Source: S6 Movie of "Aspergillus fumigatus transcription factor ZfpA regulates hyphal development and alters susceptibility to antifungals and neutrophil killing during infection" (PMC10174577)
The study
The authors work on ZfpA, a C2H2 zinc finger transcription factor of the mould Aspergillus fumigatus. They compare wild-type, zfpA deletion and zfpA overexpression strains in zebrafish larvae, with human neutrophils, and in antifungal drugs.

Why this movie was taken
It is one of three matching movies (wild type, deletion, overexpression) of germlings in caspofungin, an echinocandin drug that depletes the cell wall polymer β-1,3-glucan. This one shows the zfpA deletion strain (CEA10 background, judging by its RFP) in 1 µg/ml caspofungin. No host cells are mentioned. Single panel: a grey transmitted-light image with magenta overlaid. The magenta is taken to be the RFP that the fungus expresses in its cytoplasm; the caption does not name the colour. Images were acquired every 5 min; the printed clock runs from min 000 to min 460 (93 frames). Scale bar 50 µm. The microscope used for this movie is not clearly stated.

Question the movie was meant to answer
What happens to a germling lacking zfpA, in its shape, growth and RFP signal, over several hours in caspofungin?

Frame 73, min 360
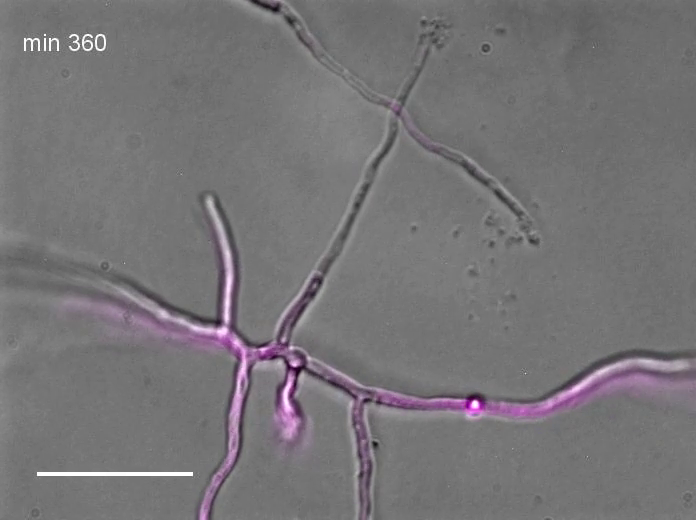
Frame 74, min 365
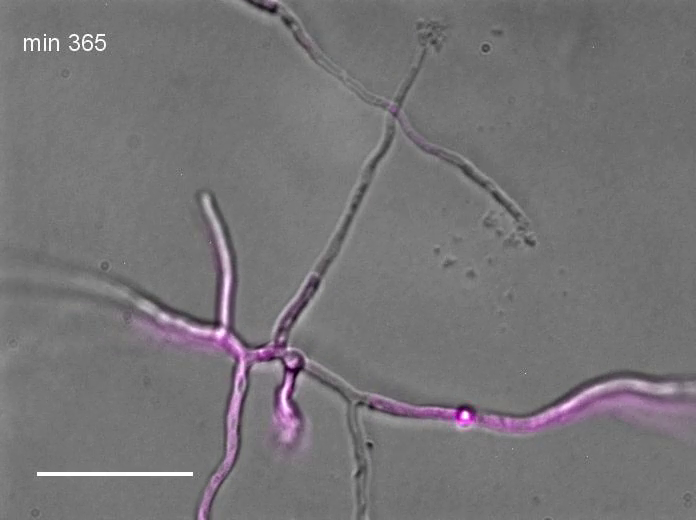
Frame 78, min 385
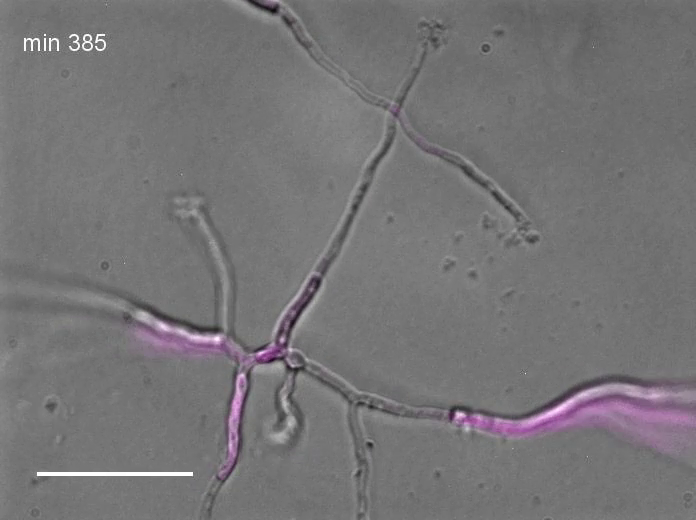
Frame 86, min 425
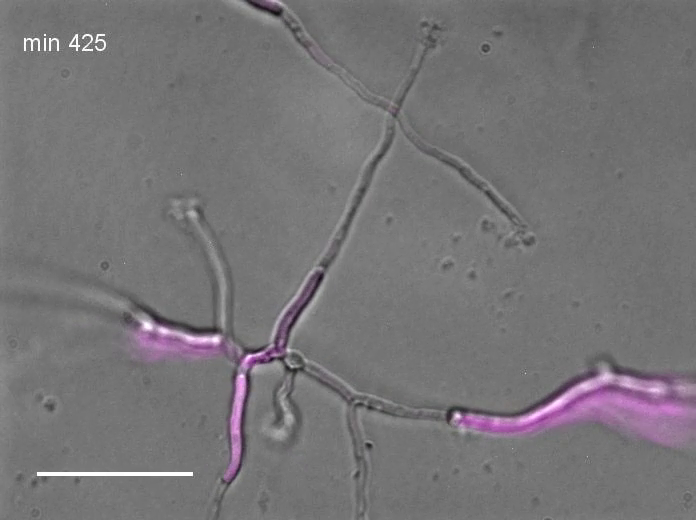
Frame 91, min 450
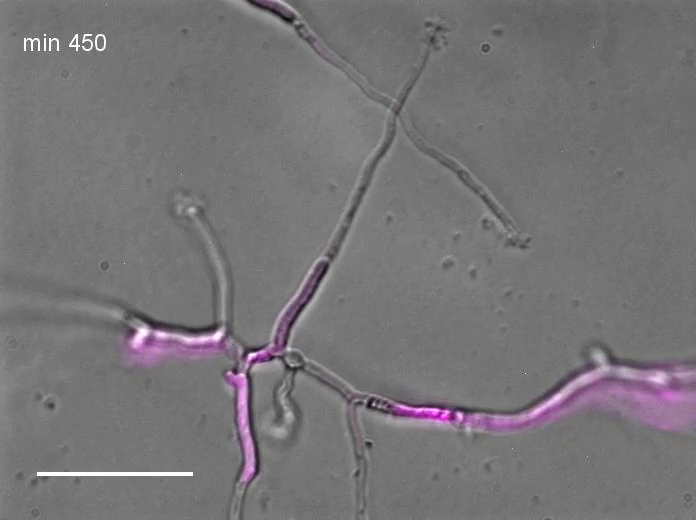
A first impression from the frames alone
Compartments carrying a visible tip or outgrowth lysed, while three tipless internal compartments survived the first wave. Seen: the apical part of the branch beside the conidium, the conidium with its third germ tube, the second tube with its lateral branch, the segment with the round outgrowth, and the older tube's lateral branch all emptied by min 385. The stump, the inner bend branch and the older-tube stretch had no visible tip and kept RFP. The vacuolated inner bend branch and stump outlasted the lateral branch, which looked full and unvacuolated, so vacuolation did not predict death here. Known: caspofungin blocks glucan synthesis, which is concentrated where wall is being made. Inference: owning an active polarity site, rather than age or position, may decide which compartment dies, so septation protects by creating temporarily non-growing units. Renewed budding might expose survivors again: the older-tube stretch and the outer second tube both leaked after projecting. The stump failed without a clear bud, so this second step is weaker.

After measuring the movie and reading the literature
Drug bursts mould compartments that carry growing tips
In one germling of a mould in an antifungal drug that weakens the cell wall, all five listed compartments with a tip, branch or bulge burst in a first wave while three tipless stretches lived on, which fits what is already published for this drug.

No septum or polarity marker was filmed, so whether a growth site causes death cannot be tested here. What can be tested is which parts lost RFP and when, in one zfpA-deletion germling and two comparison movies.

Caspofungin blocks synthesis of β-1,3-glucan, which Aspergillus lays down mainly where wall is growing. The first reader saw compartments with a tip or outgrowth empty first while tipless ones lasted. That half is there. Between min 355 and 385, 5 of 5 listed units emptied and 0 of 3 tipless units did. Examples are the branch apex, 145 to 0, and the conidium with third germ tube, 675 to 0. Background was flat, so bleaching is excluded. A neighbouring hypha's tip also burst. The count is small, and units were defined by the lysis, so it is a description. The outer second tube survived with its far end unseen.

The second half, that budding re-exposes survivors, came out against. Of 4 survivors that projected, none emptied fully and 2 lost part of their signal; the budless stump emptied. The outer tube did not leak through its bud: at frame 91 it fell from 4612 to 2920 as the dead neighbouring segment rose from 0 to 620.

Wild type repeats the broad pattern, with 6 tip- or bulge-bearing parts lost. Three things there speak against a strict rule: the conidium burst with no visible tip, the stretch whose bulge burst kept most RFP, and cytoplasm that re-entered a dead tube persisted. In overexpression about 12 tips survive, none lost. A tip is thus neither sufficient nor strictly necessary for lysis.

There is also a timing trap. Between frames 57 and 58 tips jump at least 73-83 px against about 4-8 before, and all three movies show a large image change there. Unrecorded time is likely (inference), so intervals spanning it cannot be trusted.

The source paper shows the lysis and discusses septa as protection, but I found no compartment scoring; several figures stayed unopened. The nearest paper opened already states that growing tip compartments lyse because glucan synthase sits there, septa contain the damage and new tips emerge behind septa. Others show viable interior compartments and retrograde growth into dead ones. Bowman 2002 could not be opened.

I conclude that the first-wave pattern is real and already explained. What is left is a tally of 3 of 3 branched or bulging interior units against 0 of 3 plain ones, in one germling.

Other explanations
(1) Position or age alone (apical and young die, interior and old live). For: all three tipless survivors are interior. Against: 3 interior units with a branch or bulge died, and so did the oldest unit, the conidium with third germ tube. About 10% as main driver; not excluded as contributor.
(2) Pressure or mechanical coupling: one lysis unloads a septum and triggers the neighbour. For: losses cluster in 30 min (min 355-385), and the outer tube discharged into an empty neighbour at frame 91. Against: several survivors flanked dead units for over an hour. About 25% as contributor, chiefly to late losses.
(3) Septum geometry and scoring bias: branched units have more wall and more chances to fail, and boundaries are seen only through lysis. For: no septum stain, small n. About 30% as contributor.
(4) Imaging artefact (focus, bleaching, display). Against: one-frame losses with debris while neighbours brighten. Below 2%. The frame 57-58 jump affects intervals, not which units were lost.

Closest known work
Nearest opened: PMC11069582 (shares the Keller-laboratory line of work on ZfpA): echinocandins lyse growing tip compartments because glucan synthase is at tips, plugged septa contain the damage, and new tips emerge behind septa into or around lysed compartments. Same rule; left over here is only a per-compartment tally in one germling.
PMC12884456 (opened): live imaging in caspofungin; apical and subapical lysis, subapical branching, intrahyphal and retrograde growth into a lysed spore compartment, refilling of lysed compartments. Very close to the late events here; no tip-versus-tipless tally in the passages read.
PMC8376064 (opened): septa confine echinocandin damage; interseptal compartments stay viable; aseptate mutants die.
PMC4576100 (opened): tip lysis, viable older subapical compartments, septa and intrahyphal growth after lysis.
PMC3334906 (opened): lysed tips and intact cells within one microcolony.
PMC13321839 (opened): zfpA deletion more sensitive and overexpression more resistant to caspofungin tip lysis.
Bowman 2002 (PMC127409, not available): title, as cited in checks, says caspofungin kills growing cells. From memory, unchecked, it reports dead-cell stain at tips and branch points.

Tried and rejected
Bleaching, focus and display change as causes of RFP loss: rejected. Renewed budding as the cause of late failures: came out against (0 of 4 projecting survivors emptied fully). Outer second tube leaking at its bud: rejected, its loss coincides with filling of the dead neighbour. Time from outgrowth to lysis: dropped because of the growth jump at frames 57-58. The tip tracker saturated at its window edge after frame 57 and failed for the lateral branch, so only lower limits are used. A visible tip as enough to kill: rejected by S7. Septum and polarity tests: not possible in these movies.

